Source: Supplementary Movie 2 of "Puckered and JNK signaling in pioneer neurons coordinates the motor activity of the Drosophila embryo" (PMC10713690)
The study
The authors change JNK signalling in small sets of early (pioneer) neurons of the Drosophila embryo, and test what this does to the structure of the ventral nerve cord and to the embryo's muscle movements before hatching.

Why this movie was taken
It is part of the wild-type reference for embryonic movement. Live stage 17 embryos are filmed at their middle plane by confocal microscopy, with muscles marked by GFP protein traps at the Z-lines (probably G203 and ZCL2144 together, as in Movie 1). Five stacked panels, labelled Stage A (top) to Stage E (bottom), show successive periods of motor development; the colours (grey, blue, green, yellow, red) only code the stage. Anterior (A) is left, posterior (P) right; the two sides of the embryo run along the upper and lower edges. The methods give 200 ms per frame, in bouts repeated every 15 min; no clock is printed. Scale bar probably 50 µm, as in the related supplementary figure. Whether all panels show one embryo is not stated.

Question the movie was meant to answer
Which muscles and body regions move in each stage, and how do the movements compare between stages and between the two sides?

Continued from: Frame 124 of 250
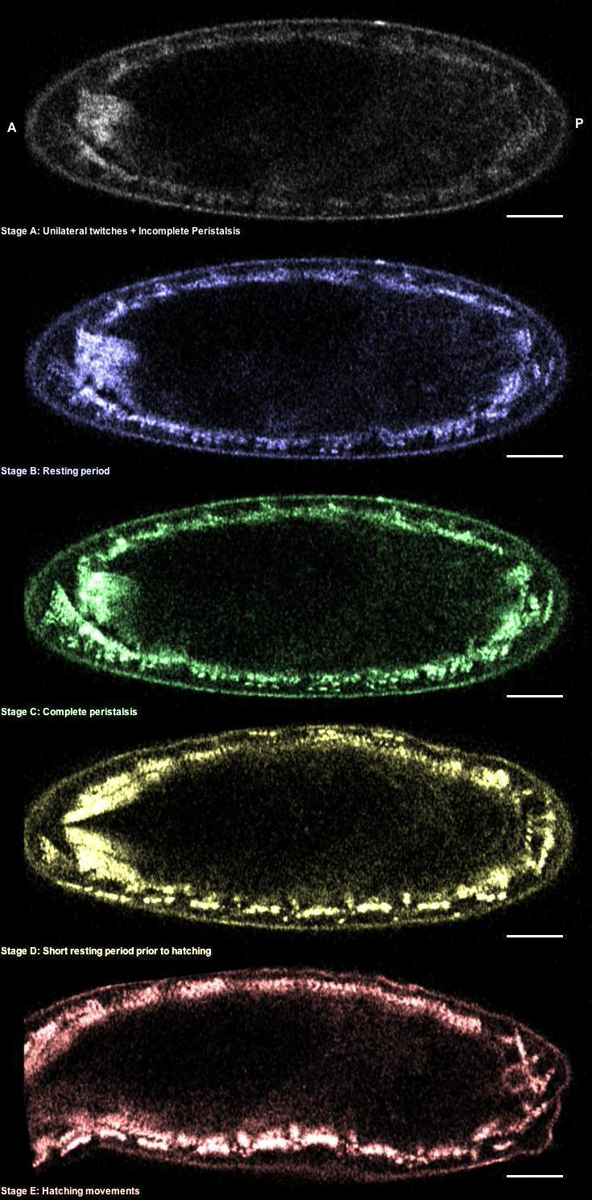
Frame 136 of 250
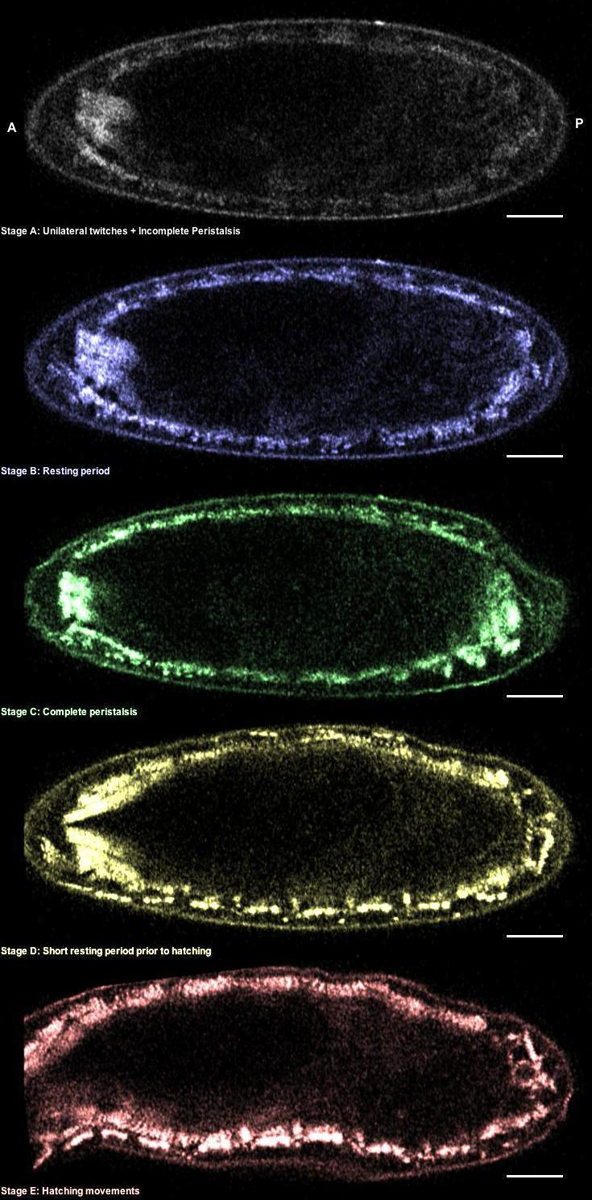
The stage C embryo contracts at its head and then, within about 0.4 s, at its tail. After a quiet spell through frame 132, the head wedge collapses at frame 134, its muscles bunch into an upright block and the anterior wall caves in, while the tail is still at rest. By frame 136 the tail muscles on both flanks have shortened and moved roughly 25 µm headward, the upper wall is pinched in front of the tail, and the head block sits farther forward. The muscle bands between are thinner and smoother, probably stretched as both ends shorten.

No constriction crosses the trunk, so this is probably a new tail initiation rather than a very fast backward wave. As in crawling larvae, tail shortening may push gut and fluid forward, starting a forward wave.

In E, the anterior muscles shift briefly at frame 132 and return. The tail rounds out as its lower projection folds away, continuing re-extension rather than exit. A, B and D stay quiet.

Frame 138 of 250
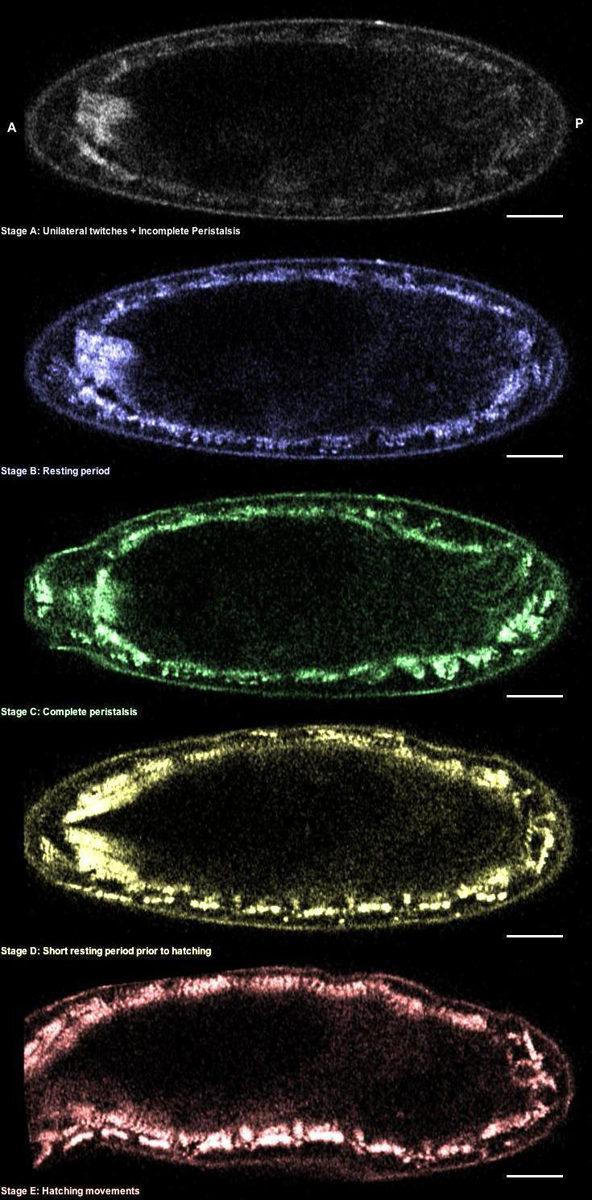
The stage C embryo releases its tail while shortening spreads headward through the posterior trunk, which supports the forward wave suggested at frame 136. By frame 137 the tail has re-extended and the upper pinch in front of it has opened. One frame later, compact muscle blocks on the lower flank reach roughly 40 µm nearer the head. The upper flank responds in the same region but differently: its muscle band bows inward from mid-body toward the tail, beneath a smooth outer contour. Both sides are therefore engaged, though unequally, perhaps through uneven motor drive or a slight body twist.

The head reverses as the tail releases. Its muscle block moves about 25 µm backward by frame 137, leaving a narrowed anterior lobe with bright structures, probably mouthpart muscles, at its tip. Tail release may let gut and fluid flow back, but active head retractors could also contribute. The wave has not visibly crossed the anterior trunk.

A, B and D stay quiet, and E holds its posture.

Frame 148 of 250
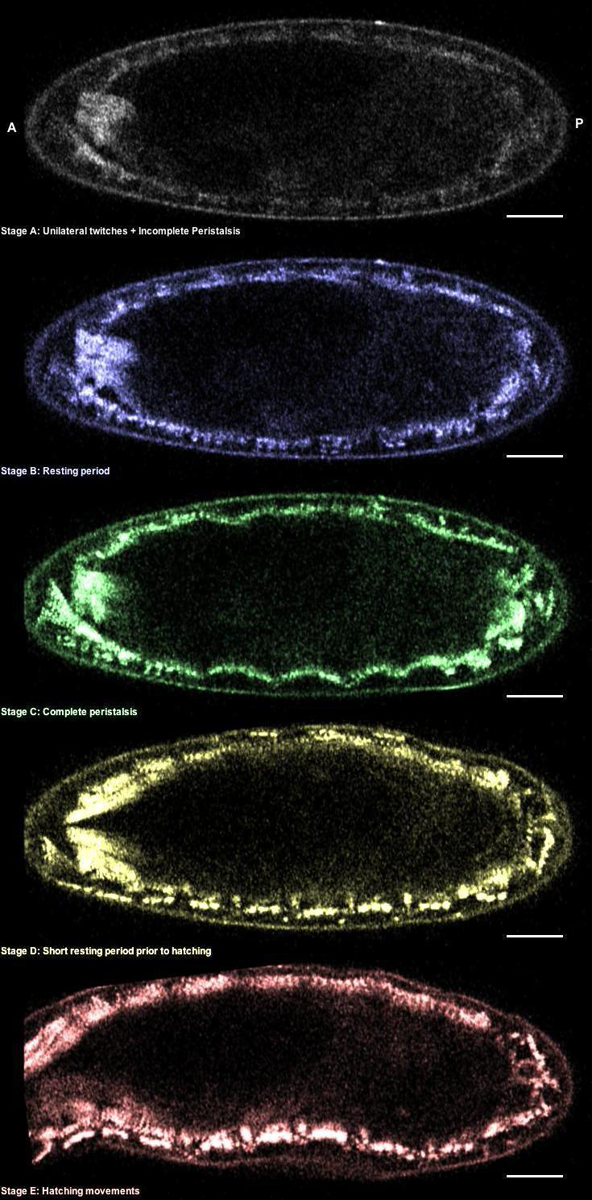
The stage C embryo settles after its contraction, with the two flanks still unequal. By frame 140 the narrowed anterior lobe has refilled and its mouthpart muscles are drawing back. By frame 143 a striated triangular muscle lies ahead of the head block, and this arrangement holds through frame 148. The posterior inward bow on the upper flank largely straightens, leaving a shallow dip farther anterior. On the lower flank, mid-trunk muscles form successive inward arcs between what are probably segmental attachments, while the fibres nearer the tail stay compact. Actively tensed fibres should pull straight, so the arcs are probably slack fibres buckled as their segments remain shortened. Shortening has thus reached mid-trunk, as a forward wave predicts, but I cannot see a bilateral constriction reach the head.

In D, both head muscle groups pull back at frame 140 and recover by frame 141, so this "rest" allows brief head twitches without trunk recruitment. A's head muscles swing forward by up to 9 µm at frames 141-143. As they recover, its tail muscles bunch headward on both flanks over frames 145-148, so stage A can already engage both sides of the tail, with no wave seen following. B stays quiet, and E's upper posterior fold slowly eases.

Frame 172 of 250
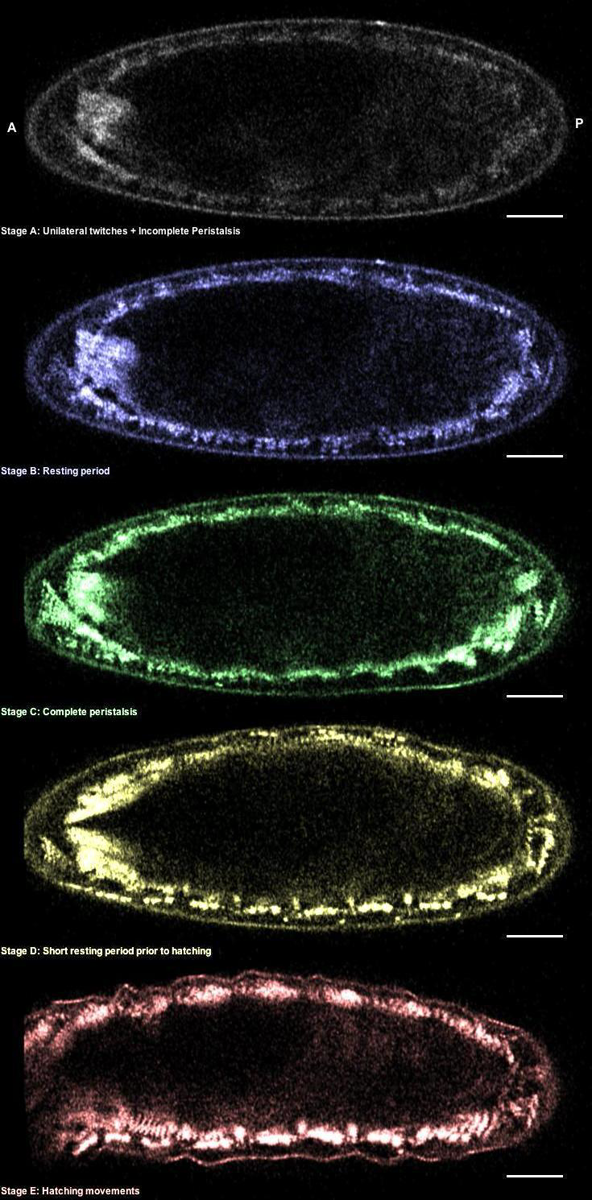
The stage C embryo now carries a contraction forward, on both sides, to its head. Its tail stays bunched through frame 152. At frame 154 both flanks pinch inward by 7-12 µm in the posterior trunk as the tail re-extends. The paired constriction then runs headward, level on the two sides at frames 155-156, and covers about 190 µm on the upper flank and 110 µm on the lower by frame 157. The lower dip lingers to frame 159; at frame 160 the head muscles are compressed and the anterior wall caves in, and the wedge returns by frame 162. Tail release, travelling paired constriction and then head contraction make this a complete forward wave, with nerve cord circuits probably recruiting left and right together. It takes about 1.4 s at the stated rate, close to the 1 s of mature larvae and far from the 10 s of the first embryonic waves [PMC3631234]. The head moves again at frame 168 and tail muscles shorten at frame 169, probably starting another cycle.

Stage E's long pause ends at frame 172. Muscles on both flanks form compact blocks beneath scalloped walls, the anterior trunk broadens, and the tail gains about 12 µm, probably a renewed hatching thrust. The recovered symmetry argues against body tilt alone explaining the earlier side difference.

B's head muscles skew slightly near frame 160, and A's at frame 154; both recover. D stays quiet.

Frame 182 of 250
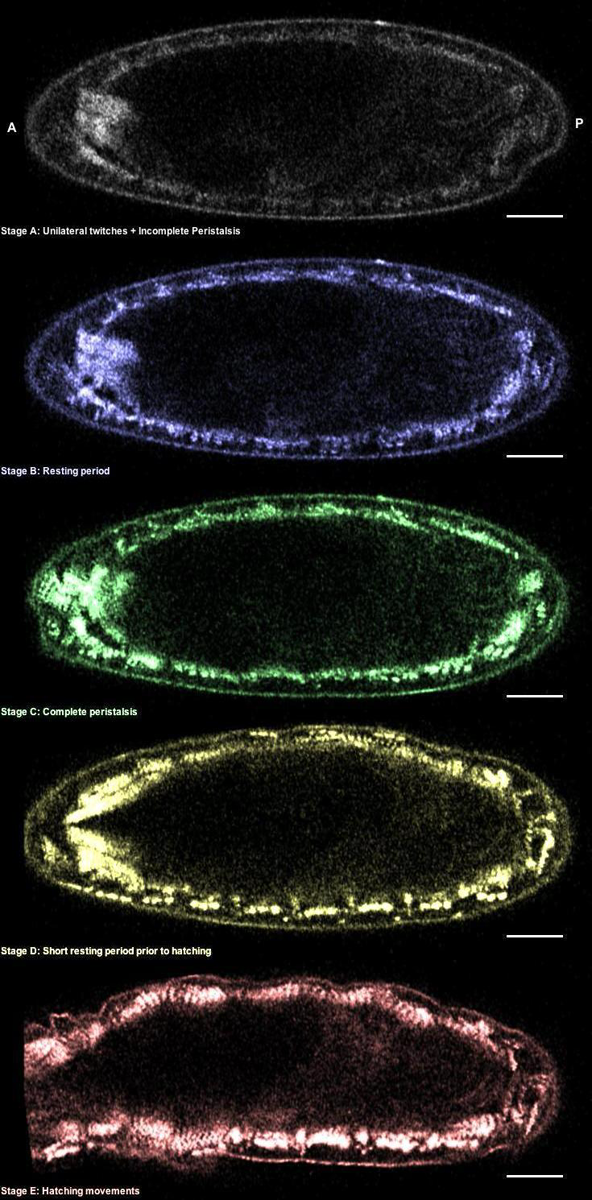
The stage E embryo has lost the broad anterior trunk of its renewed thrust without moving its tail forward. At frames 174-175 striated tail muscles briefly line up straight and oblique across the hind end. By frame 177 they are gone, and the anterior upper flank has folded and sunk roughly 15-20 µm inward, where it stays. This tail-then-front order could be a forward wave, but no constriction is seen crossing mid-trunk; a retracting head or a tight shell opening could also narrow the front.

In C, the tail holds its bunched state for about 2 s. By frame 182 the posterior muscles have lengthened, while the head muscles press forward and the wall beneath them dents. This completes the tail-to-head order, although no trunk wave is resolved.

A now gives its clearest one-sided twitch: at frame 182 lower posterior muscles pull the wall inward while the opposite wall stays smooth. That suggests one side can still be activated alone. B's head muscles skew forward at frame 177, then recover; D rests.

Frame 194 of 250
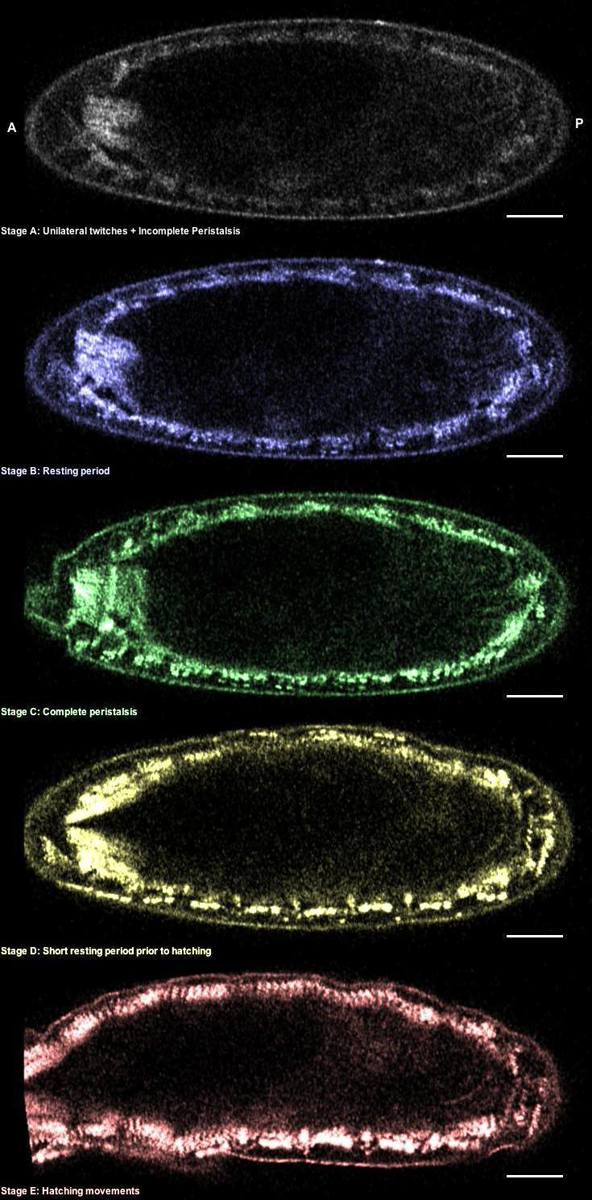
The stage C embryo finishes its wave, rests about 1 s, then contracts its head again. At frame 184, as the head muscles recover, the lower wall briefly dips inward at mid-body while the opposite wall stays smooth. This is either a local one-sided contraction or slack wall buckling as the head re-extends. By frame 192 the head muscles have collapsed into an upright block and the upper anterior wall has caved in; by frame 194 a narrowed lobe lies ahead of symmetric shoulders, with the block broad and striated. Lower tail muscles thin at the same time, probably pulled longer as the front shortens. This head-first onset repeats frame 134, but no trunk wave has followed yet.

In E, the sunken anterior fold opens by about frame 188 and upper-flank muscles lengthen into striated bands. Lower-flank muscles stay compact and the tail gains no ground, so the unequal release between thrusts recurs.

A's one-sided twitch is gone by frame 184, showing how brief it is. B's head muscles skew briefly, and D rests.

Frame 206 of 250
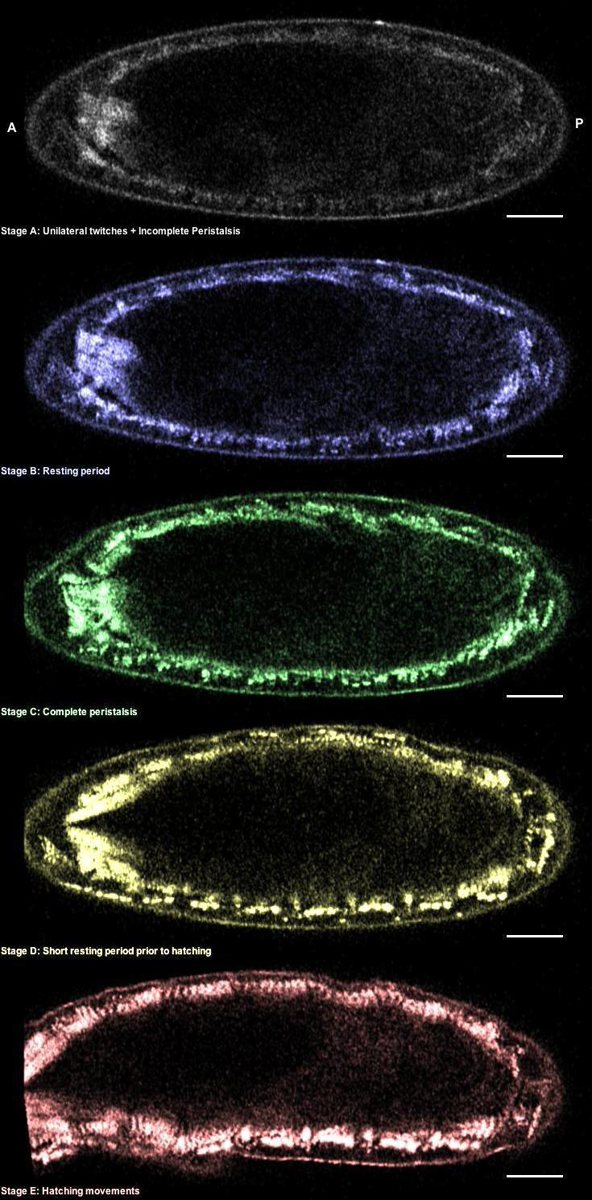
The stage C embryo swings and strokes its head without recruiting a clear trunk wave, so the contraction at frame 194 now looks more like the start of a head-specific cycle than a backward wave. At frames 195-197 a long, taut muscle reaches the tip along the upper side, while evenly spaced muscles on the lower side slant obliquely. By frame 198 the head muscles form a short oblique bar near the tip. The earlier arrangement returns at frames 200-201, so two states alternate over about 1 s. Because the two sides differ, this is probably head turning with mouth hook strokes, which the authors list as a movement type of its own, rather than simple symmetric protraction. The head block re-forms through frames 202-206, led by striated muscle, probably of the mouthparts. In larvae, left-right asymmetry during turning is likewise confined to the anterior segments [PMC4637366], so head and feeding circuits may run apart from trunk circuits here too.

By frame 206, upper-flank strands behind mid-body slant inward under a smooth wall, perhaps the first trunk response or slack fibres.

E holds its unequal posture without tail advance. A's head muscles skew back by about 13 µm at frame 195, then recover; B and D rest.

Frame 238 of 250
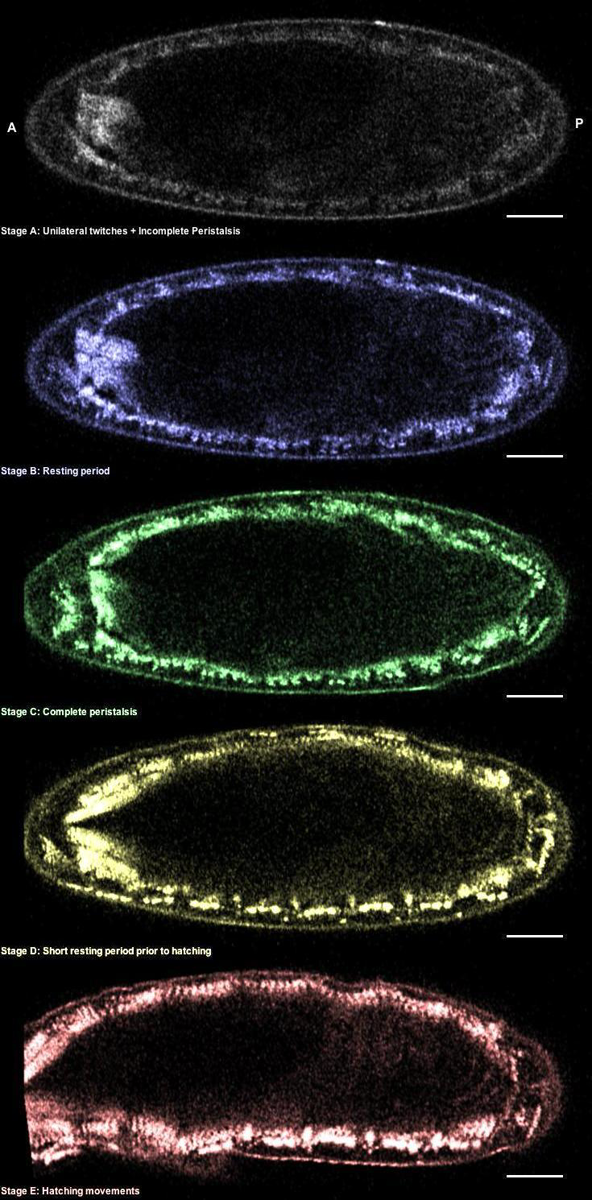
The stage C embryo keeps turning and thrusting its head, and the trunk answers only locally. At frame 211 the head muscle block is pulled back between folded anterior walls, and from frame 212 it relaxes into a thin upright bar with a refilled head lobe ahead. At frame 216 the lower flank dips at mid-body; by frames 220-223 the lower wall is drawn in about 9-14 µm farther back, where muscles separate into compact blocks. Meanwhile, at frames 221-223, the bar is pushed close to the tip, whose wall is notched inward, and from frame 224 the upper anterior wall caves in while the lower anterior muscles slant obliquely, as at frame 196. The lower dips shift tailward, not headward, and the upper flank stays smooth, so this is not a resolved forward wave. One-sided posterior shortening may still push gut and fluid toward the head.

The upright bar is back at frame 231, but the head turns once more at frame 236 before settling by frame 238. The lower posterior wall stays drawn in and the tail muscles keep a newly pointed arrangement, so recovery is uneven along the body.

E holds its posture without tail advance. A's tail twitches at frame 220 and its head muscles swing forward by about 12 µm at frame 230; B and D show no clear contraction.

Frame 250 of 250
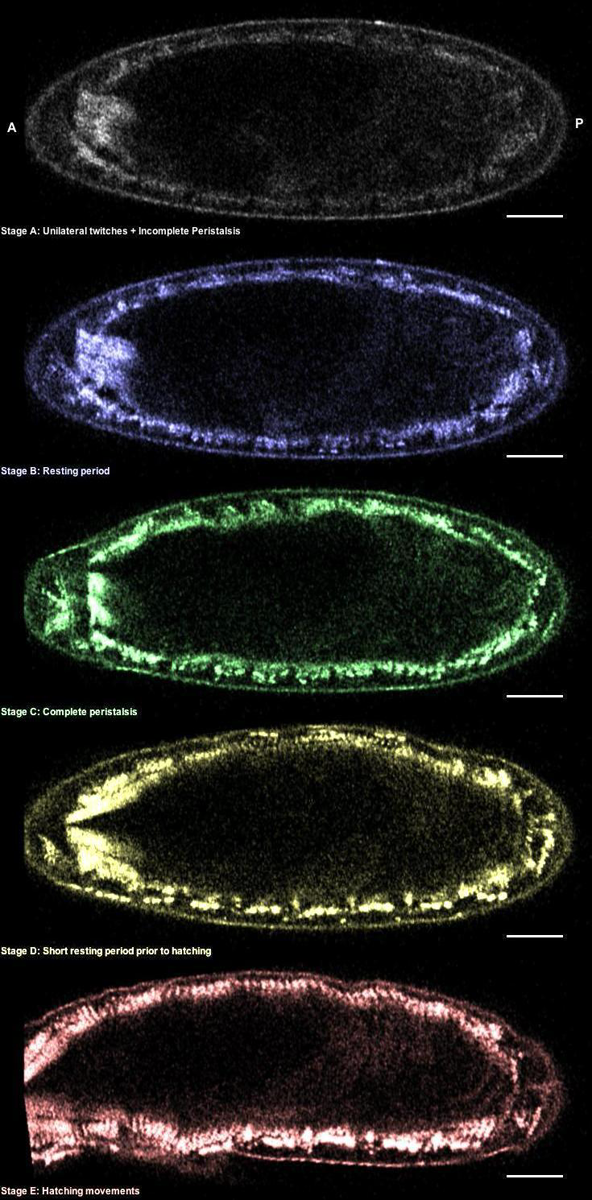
The stage C embryo makes another fast head stroke, and the trunk responds behind it. At frame 240 lower-flank muscles bow inward at mid-body while the other side stays smooth; they straighten by frame 242, so this is either a brief one-sided contraction or slack fibres buckling. The head muscles are pulled back and to one side at frame 245, shoot forward as long slanting bands at frame 246, with the wall above them flattened, and return to an upright block by frame 247-248.

Upper-flank fibres buckle just behind the head at frame 248, then in a series toward mid-body at frame 250. This head-to-trunk order could be the start of a backward wave, but passive slack from the recoiling head would look similar, and the lower flank shows no matching constriction.

E's tail gains no further ground, so the movie ends without complete hatching. In A, the upper posterior flank appears to dip briefly at frame 246, opposite to the side of its clearest earlier twitch, so single-sided activity may occur on either side. B and D stay quiet. D's rest beside C's activity fits a real quiet phase before hatching, though the movie cannot show whether motor drive is suppressed or merely absent.

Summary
Motor neurons in the ventral nerve cord drive segmental body-wall muscles. These shorten against the fluid and gut they enclose, so contraction can also push the head or tail. The movie samples five stages over about 50 s at the stated rate.

Stage A swings its head muscles repeatedly by about 10 µm (near 7, 14, 28, 39 and 46 s) and twitches its tail, sometimes mainly on one flank (36.4 s), sometimes on both (13.8 s, 29-30 s). B only jerks its head, most at 8 and 35.4 s. C alternates quiet spells with head turns and waves: a mainly one-sided forward wave that fades at mid-body (2.8-3.4 s), a head-first sequence that spreads weakly tailward (15.6-17 s), and a complete bilateral forward wave (30.6-32 s). D rests, apart from the opening of a flank crease (11 s) and one head twitch (28 s).

E retracts, thrusts and retracts its head (10.4-12 s), sends a bilateral wave forward (11.4-11.6 s), thrusts again (12.6-13.8 s) and sends another wave (14.2-15 s). It then holds shortened, relaxes unequally while its tail slips back, and thrusts near 34 s. The front leaves the view, probably through the shell, but the tail never follows completely.

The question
The movie answers this partly. A moves mostly at its head and tail; its clearest trunk twitch is posterior and one-sided (frame 182), and its "incomplete peristalsis" shows at most as head and tail acting together (frames 69-70, 141-148) with no constriction between. B and D rest, apart from small head movements. C recruits head, trunk and tail: at frames 154-157 a paired constriction crosses the trunk at nearly matched levels, while the wave at frames 14-17 is one-sided and many head movements spare the trunk. E recruits the whole trunk: paired constrictions travel forward at frames 57-58 and 71-75, before or between hatching thrusts. Movement therefore goes from local toward bilateral waves, interrupted by rest, but one-sided activity persists into C. A bright speck at the same place on the outer envelope in A, B and C suggests these panels show one embryo; for D and E this is unclear. One short clip per stage, coarse sampling and E's cropped head prevent firm rates or completion counts.

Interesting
1. C's head cycles without a clear trunk wave (frames 192-206, 221-238), in asymmetric states that fit head turning and mouth hook strokes. Head circuits may mature as a separate rhythm. Moderately sure, as the single plane could miss trunk activity. Test: image calcium in brain, subesophageal zone and nerve cord together, then silence head motor neurons.

2. E's waves engage both sides almost together, yet its muscles release unequally (frames 83-124, 182-194). Relaxation may be less tightly coordinated than recruitment, or the body may be tilted. Low to moderate confidence. The tail slips back as they lengthen, so the hold may matter for escape. Test: volumetric imaging with calcium reporters in motor neurons on both sides.

3. C's head block sits farther forward while the tail is shortened and moves back as it releases (frames 136-137); E's head also thrusts while its tail pulls in (frame 55). Fluid and gut may couple the ends mechanically. Moderately sure, though active head muscles could contribute. Test: optogenetically block posterior motor neurons, or activate them with head motor neurons silenced, and measure head displacement.

